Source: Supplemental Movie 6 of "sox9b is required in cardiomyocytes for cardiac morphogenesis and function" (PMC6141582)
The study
The authors ask what the transcription factor gene sox9b does in heart muscle cells. They built a truncated, dominant-negative form (dnsox9b), which keeps the DNA-binding domain but lacks the C-terminal activation domain and is meant to block expression of sox9b target genes. The Gal4/UAS system drives it only in cardiomyocytes, using the myl7 promoter.

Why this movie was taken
It is one of three movies (4-6) of living dnsox9b larvae at 72 hours post fertilization, genotype Tg(myl7:Gal4VP16;UAS:dnsox9b-2A-tRFP). Other movies show 48 hpf dnsox9b fish and control fish expressing tRFP alone at 48 and 72 hpf. This is a single-panel brightfield view of the heart at 20x; grey levels are transmitted light, and no fluorescence is shown. A red on-screen label marks the ventricle; nothing else is labelled. The file has 299 frames; no clock, frame interval or scale bar is visible in the frames supplied.

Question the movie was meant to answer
What do the heart's shape, its contraction and any blood movement look like in a larva of this genotype at this stage?

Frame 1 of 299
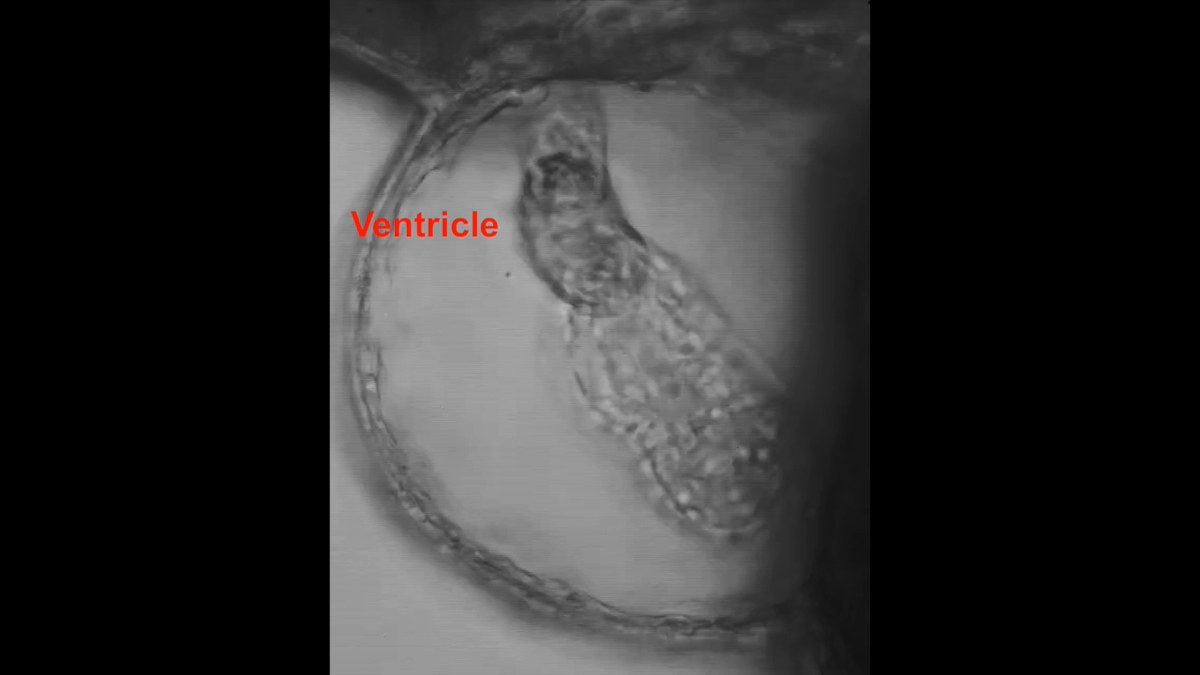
This is the heart of a living 72 hpf larva, whose cardiomyocytes carry the dnsox9b driver meant to silence sox9b targets. In a normal zebrafish, venous blood enters the thin-walled atrium, crosses the atrioventricular canal into the thicker ventricle, and leaves through the outflow tract to the ventral aorta. By this age the heart has usually looped, and it sits in a snug pericardium.

Here the labelled ventricle is small, dense and narrow, tapering into what is probably the outflow tract at the roof of the cavity. A constriction, probably the atrioventricular canal, joins it to a longer, paler chamber that I take to be the atrium. The two lie almost in line, which may mean incomplete looping. However, the chambers of the study's 72 hpf control also follow one another when seen from the side, so this view cannot settle looping. The clearer differences are the slender, stretched form and the pericardial sac, which balloons far beyond the heart around clear fluid: marked edema, which commonly accompanies poor cardiac output and may itself pull the heart straight.

The atrium is speckled with rounded profiles, which could be blood cells in the lumen or cells of its wall. One frame shows neither the beat nor flow. The coming frames can test whether each chamber shortens, in what order, and whether blood advances. Larvae this young can survive poor circulation because oxygen reaches their tissues by diffusion (PMC5944013).

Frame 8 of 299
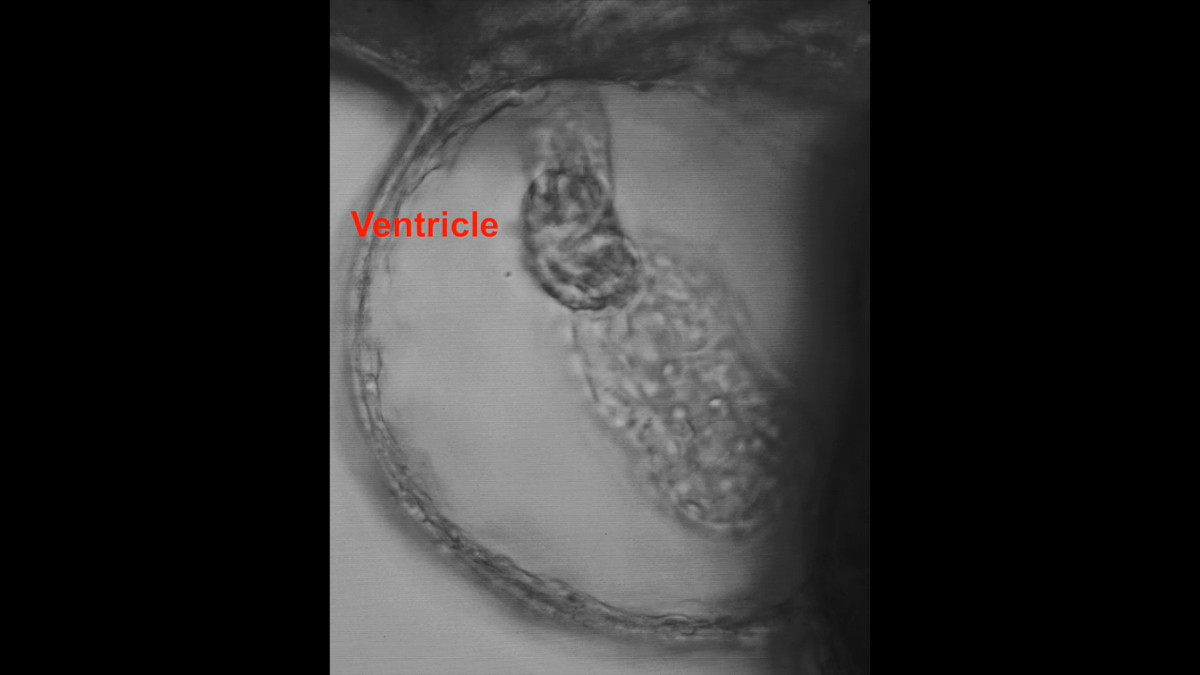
The ventricle contracts over these frames while the atrium relaxes, so this heart does beat and its chambers work out of phase. The ventricular myocardium draws its outflow end back toward the atrioventricular canal, and the chamber becomes shorter and sharper-edged. The dark cap that filled its outflow end breaks up and clears as the wall closes in, as expected if it were a packet of blood cells being squeezed out; where the cells go cannot be followed. The interior then shows two dark lobes with a pale crease between them, perhaps remaining cells or wall buckling inward. The outflow segment stretches as the ventricle retracts.

The atrium, whose free wall was drawn straight beside the canal, bulges outward there and rounds up. Its wall is slackening and the chamber is probably refilling from the venous side; no sustained stream is seen coming back out of the ventricle, although a brief leak through the canal could be missed.

At least one bright profile in the atrium stays nearly in place throughout. It could be a wall cell, or a blood cell resting in still fluid while this part of the chamber is slack. Contraction is therefore present, and some emptying is likely, but the path of the blood is not shown.

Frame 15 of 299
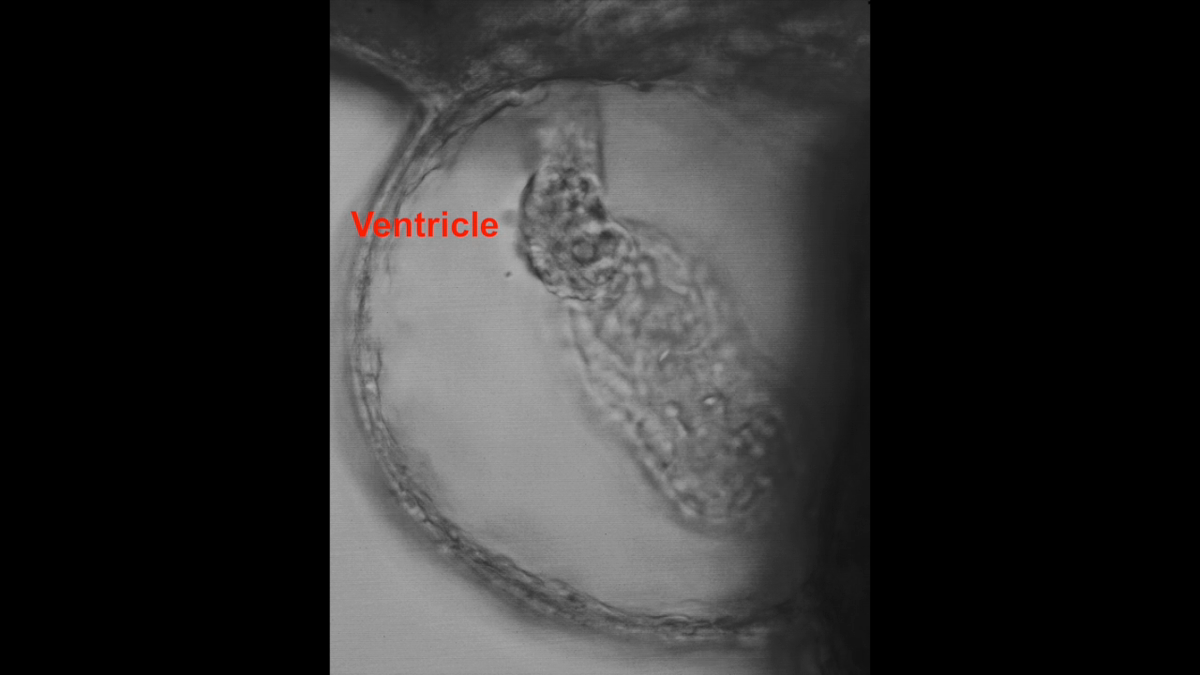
The ventricle stays small and finishes its contraction rather than refilling: its atrioventricular end draws up a little toward the outflow, mostly in the first half of the interval, and the chamber narrows further. The pale crease between the lobes disappears, so it was probably a passing feature, either a fold of the wall or a gap between blood cells still in the lumen. A ringed profile comes into view near the canal; it could be infolded wall or cushion tissue. The outflow segment narrows, consistent with elastic recoil as fluid leaves it, though direction cannot be seen.

The atrium's shoulder follows the retreating ventricle and bulges beside the canal, while its far end narrows slightly. The ventricle is probably tugging the slack atrium lengthwise: one rounded atrial profile becomes a slanted streak, whereas its brighter neighbour barely moves. Most profiles drift slowly and together toward the canal. That is what either wall cells or blood cells in nearly still fluid would do while the atrium rests and no squeeze is driving it, and none crosses the canal yet.

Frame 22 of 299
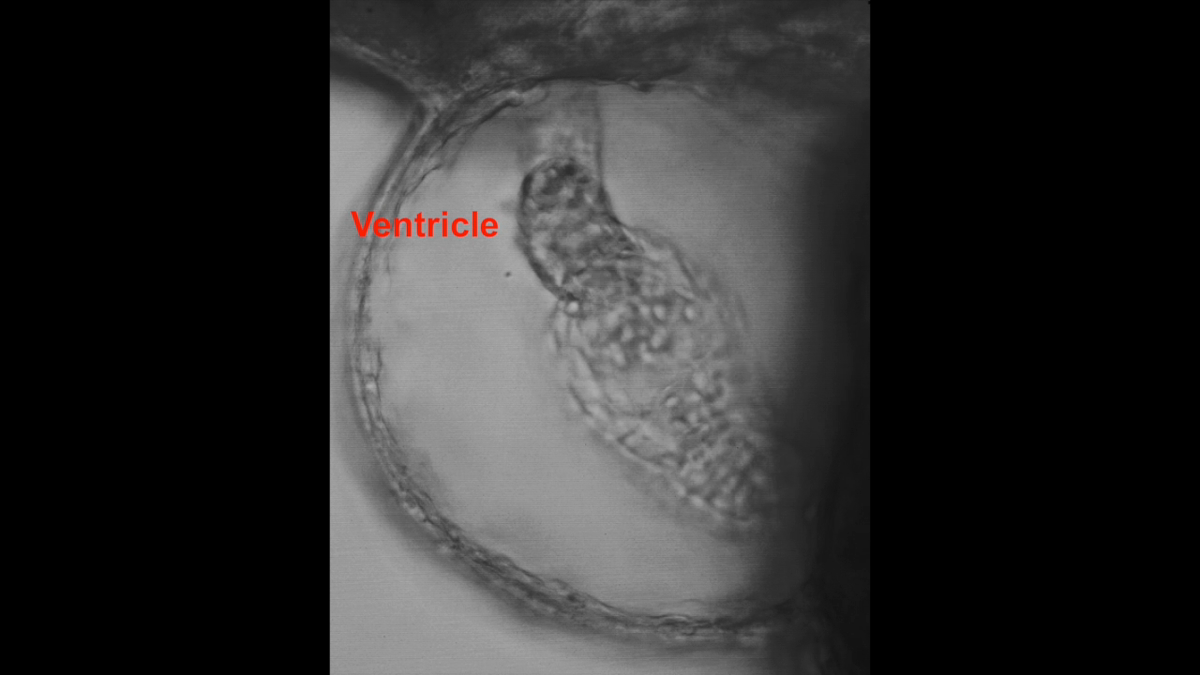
The heart holds nearly still at first, then changes phase: the ventricle begins to relax as the atrium starts to contract. The ventricle lengthens slightly toward the outflow, and its crumpled interior becomes smoother and paler. The ringed profile beside the canal disappears as the chamber slackens, so it is either a fold of contracted wall or a piece of tissue that the contracted wall brings into view.

In the atrium, the venous end narrows and its profiles crowd together, while the part nearest the canal widens. That pattern suggests contraction starting at the venous pole, where zebrafish pacemaker cells normally sit, and pushing fluid toward the canal, so atrium-to-ventricle sequence is preserved here.

A cluster of rounded profiles gathers in the widened region and streams toward the canal, speeding up in the last few frames while the atrial wall around it hardly moves lengthwise. The bright profile that had rested in mid-atrium is swept off its place in the same surge. Profiles that move past their wall in this way are most probably blood cells. The leading ones have reached the canal by the end, so the atrium is delivering blood to the ventricle's inlet.

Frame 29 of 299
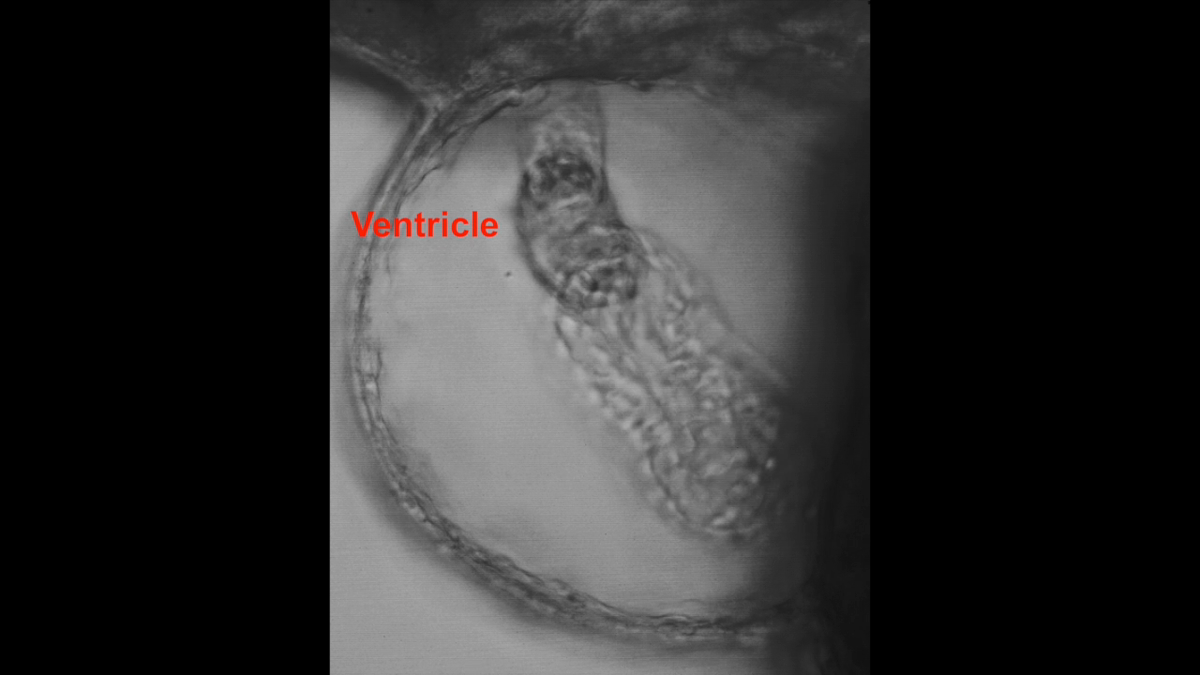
The atrium's contraction reaches the canal and the ventricle relaxes and fills, so the atrium-to-ventricle sequence holds. The atrial wall draws inward beside the canal and becomes creased and crowded, while the venous end widens and rounds, either because it is already relaxing or because some fluid is squeezed backward.

The rounded profiles that lay in the atrium just below the canal move quickly through it, and within about three frames a dense clump of the same grains fills the ventricle's inlet. These are blood cells crossing from atrium to ventricle: they travel much faster than the wall beside them. The clump then holds at the inlet for a few frames.

At the same time a dark, grainy cap forms at the ventricle's outflow end, probably blood cells carried there, although single cells cannot be followed through the dense middle of the chamber. The dark ends and pale middle of the relaxed ventricle are therefore better explained by where the cells collect than by buckled wall. Compared with its contracted state, the ventricle is longer and also wider, by roughly a sixth in each direction, so it takes in real volume, though the chamber remains small.

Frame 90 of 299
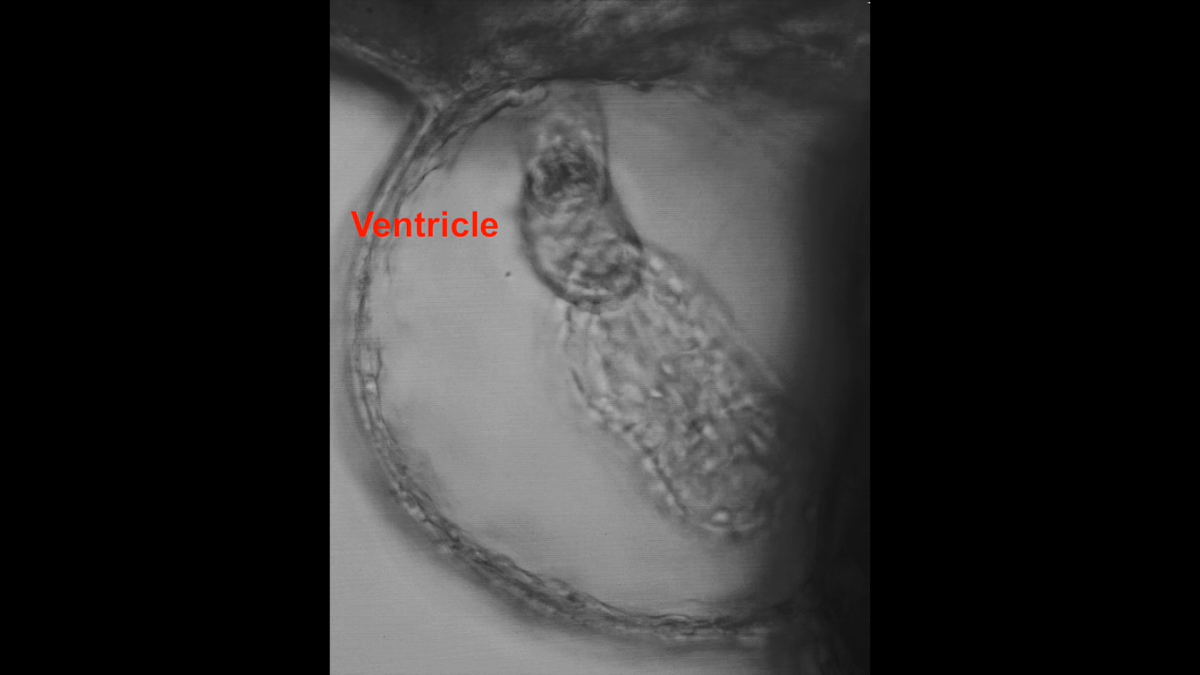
The heart keeps a regular, coordinated beat of about 29 frames, so conduction from atrium to ventricle appears intact while the stretched, edematous form shows no visible change. By frame 90 the ventricle is long and relaxed, its inlet end smooth and rounded, while the atrium slackens after its contraction. In the beat just completed, the ventricle shortens and narrows, stays small for roughly a third of the cycle, then expands abruptly as the atrial squeeze arrives. It gains width as well as length, but the chamber is small, so the volume moved per beat is probably modest.

Comparing beats now separates wall from blood. The contracted ventricle looks almost identical each time, including the ringed profile near the canal, which is therefore a fixed piece of tissue, a fold or a cushion, that moves with each beat. The profiles inside the atrium are arranged differently at the same moment of each beat, although the atrial wall repeats closely. They are therefore free blood cells rather than wall cells. The packet that crosses the canal and the dark cap at the ventricle's outflow end also differ from beat to beat, which means their cells are exchanged. No single cell can be followed from the ventricle into the outflow, so the last step of forward flow is not resolved.

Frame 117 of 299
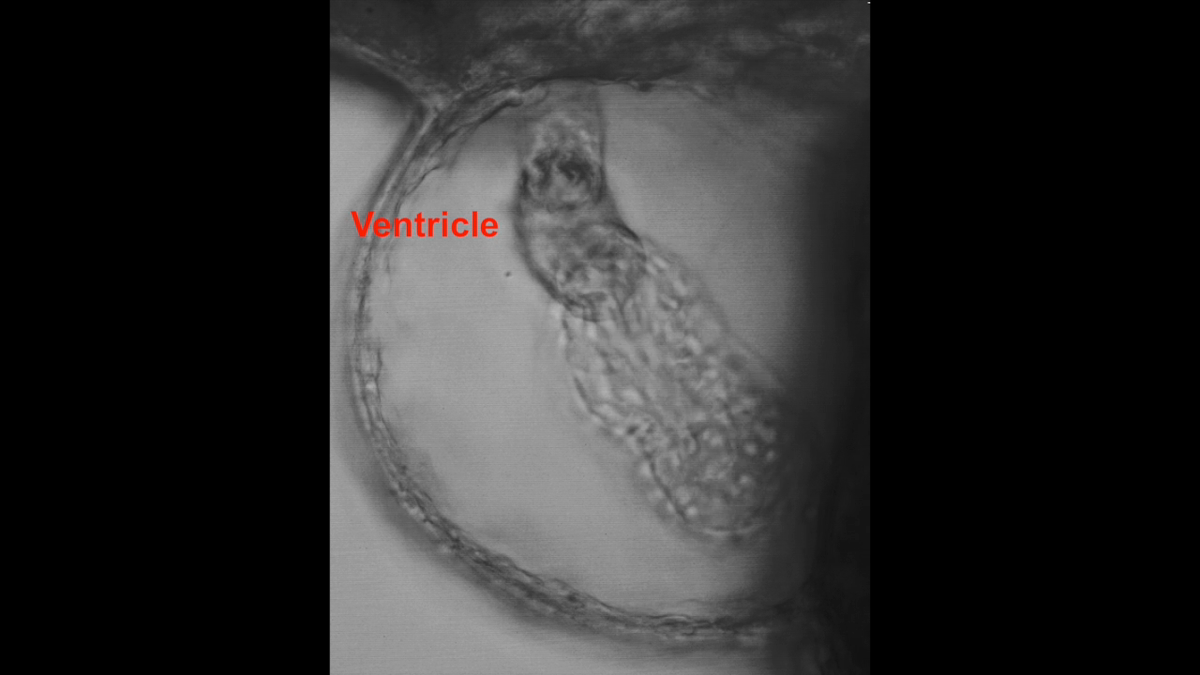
The heart completes about one more beat and returns to nearly the same state, so rhythm and atrium-to-ventricle order hold, with no visible change in its stretched form or the edema. The ventricle shortens, narrows and creases, then lengthens and widens again as the atrium contracts. It ends smooth and relaxed, still a slender tube.

As the ventricle expands, blood cells from the atrium crowd its inlet as dark grains. They clear from the inlet within a few frames, before the next ventricular contraction begins. As they go, dark strands stretch from the inlet back into the atrium, which suggests that some of the cells spill back as the atrium slackens; others may have moved deeper into the ventricle, and the direction cannot be settled at this speed. Some reverse flow at the canal is also usual in normal embryos on the second and third days, before the valves work (PMC2773122).

In the atrium, round profiles spread through its middle give way to lengthwise streaks near the canal, while beads stand out at the venous end. Streaks along the margin are probably wall creases drawn out as the chamber moves, and those in the lumen may be blood cells smeared by their speed. The beads are probably blood cells refilling the venous end.

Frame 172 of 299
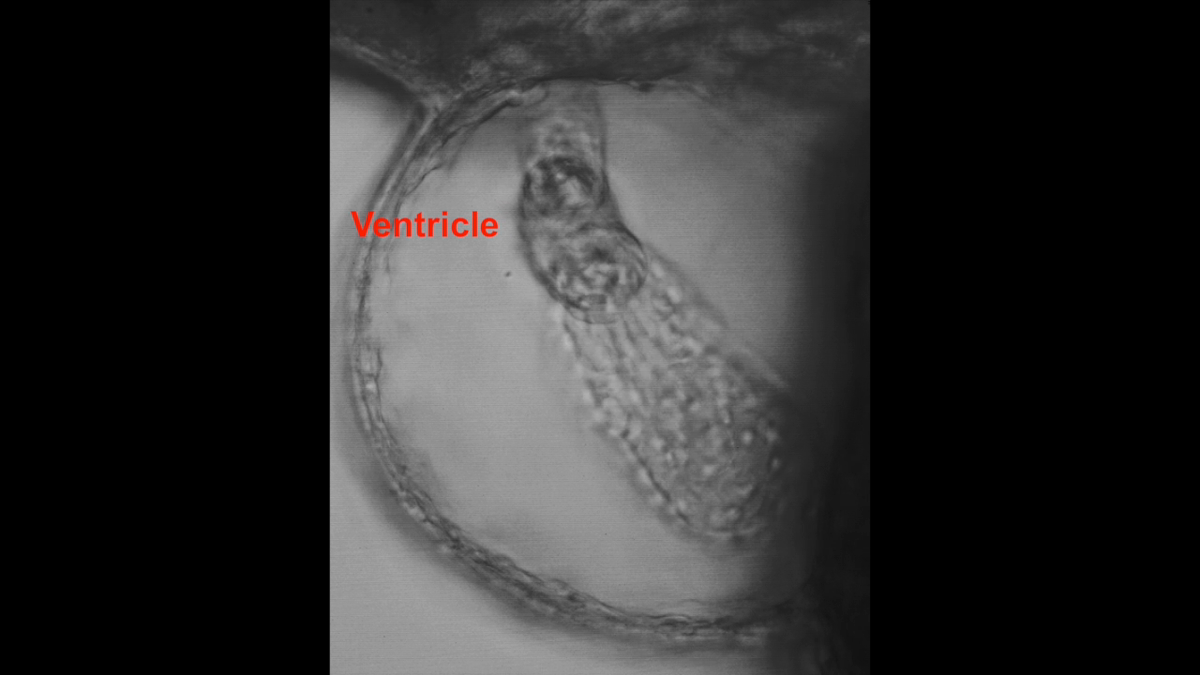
The heart has beaten about twice more at nearly the same pace. Its stretched form, narrow ventricle and swollen pericardium are unchanged, so the muscle neither tires nor recovers over this stretch.

The latest beat shows how the atrium contracts. Its venous end narrows first while the part beside the canal bulges and fills with blood cells. A waist then appears partway along the chamber, and the squeeze moves toward the canal while the venous end rounds up again. The atrial muscle therefore contracts as a travelling wave, which supports activation from the venous pole. It also favours my earlier idea that the venous end widens because it is already relaxing, although some backward flow remains possible; fresh blood cells crowd that end as it reopens. The wave takes over a third of the beat, resembling the peristaltic squeeze of younger heart tubes; slow conduction is only a guess.

The cells ahead of the wave pass through the canal into the ventricle, which lengthens and widens as they arrive. The atrial stroke thus moves blood forward into the ventricle. No cells can be followed onward into the outflow, so what the ventricle then delivers to the body is not shown.

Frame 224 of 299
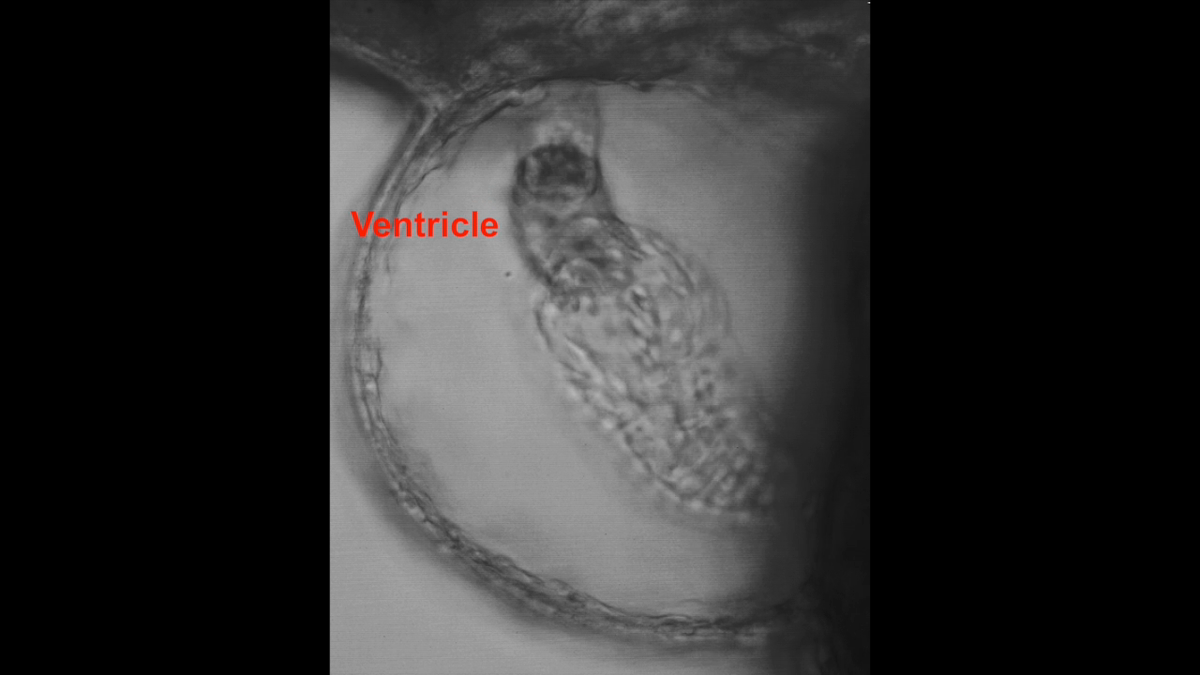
The heart has beaten about twice more at the same pace, with no visible change in its stretched form or the swollen pericardium, so the defect is stable over this stretch.

The latest beat suggests the ventricle relaxes in two steps. It stays short and crumpled for about ten frames, then its muscle lets go within a few frames: the outflow end springs toward the outflow tract while the atrium bulges beside the canal. Comparison with the preceding beat suggests that the inlet end lengthens next, as the atrial wave reaches the canal. The shortening atrium could also be pulling the canal toward itself, so part of the late lengthening may be traction added to filling.

The release coincides with a surge of blood. The dark-rimmed cells that had gathered below the canal rush through it and are lost into the ventricle's inlet within about three frames, just as a dark, grainy cap forms at the outflow end. The cap is probably packed blood cells: it is darker in this beat than in the one before, whereas the contracted wall hardly differs between them. The ventricle therefore fills abruptly from the atrium in this beat, although onward flow into the outflow cannot be followed.

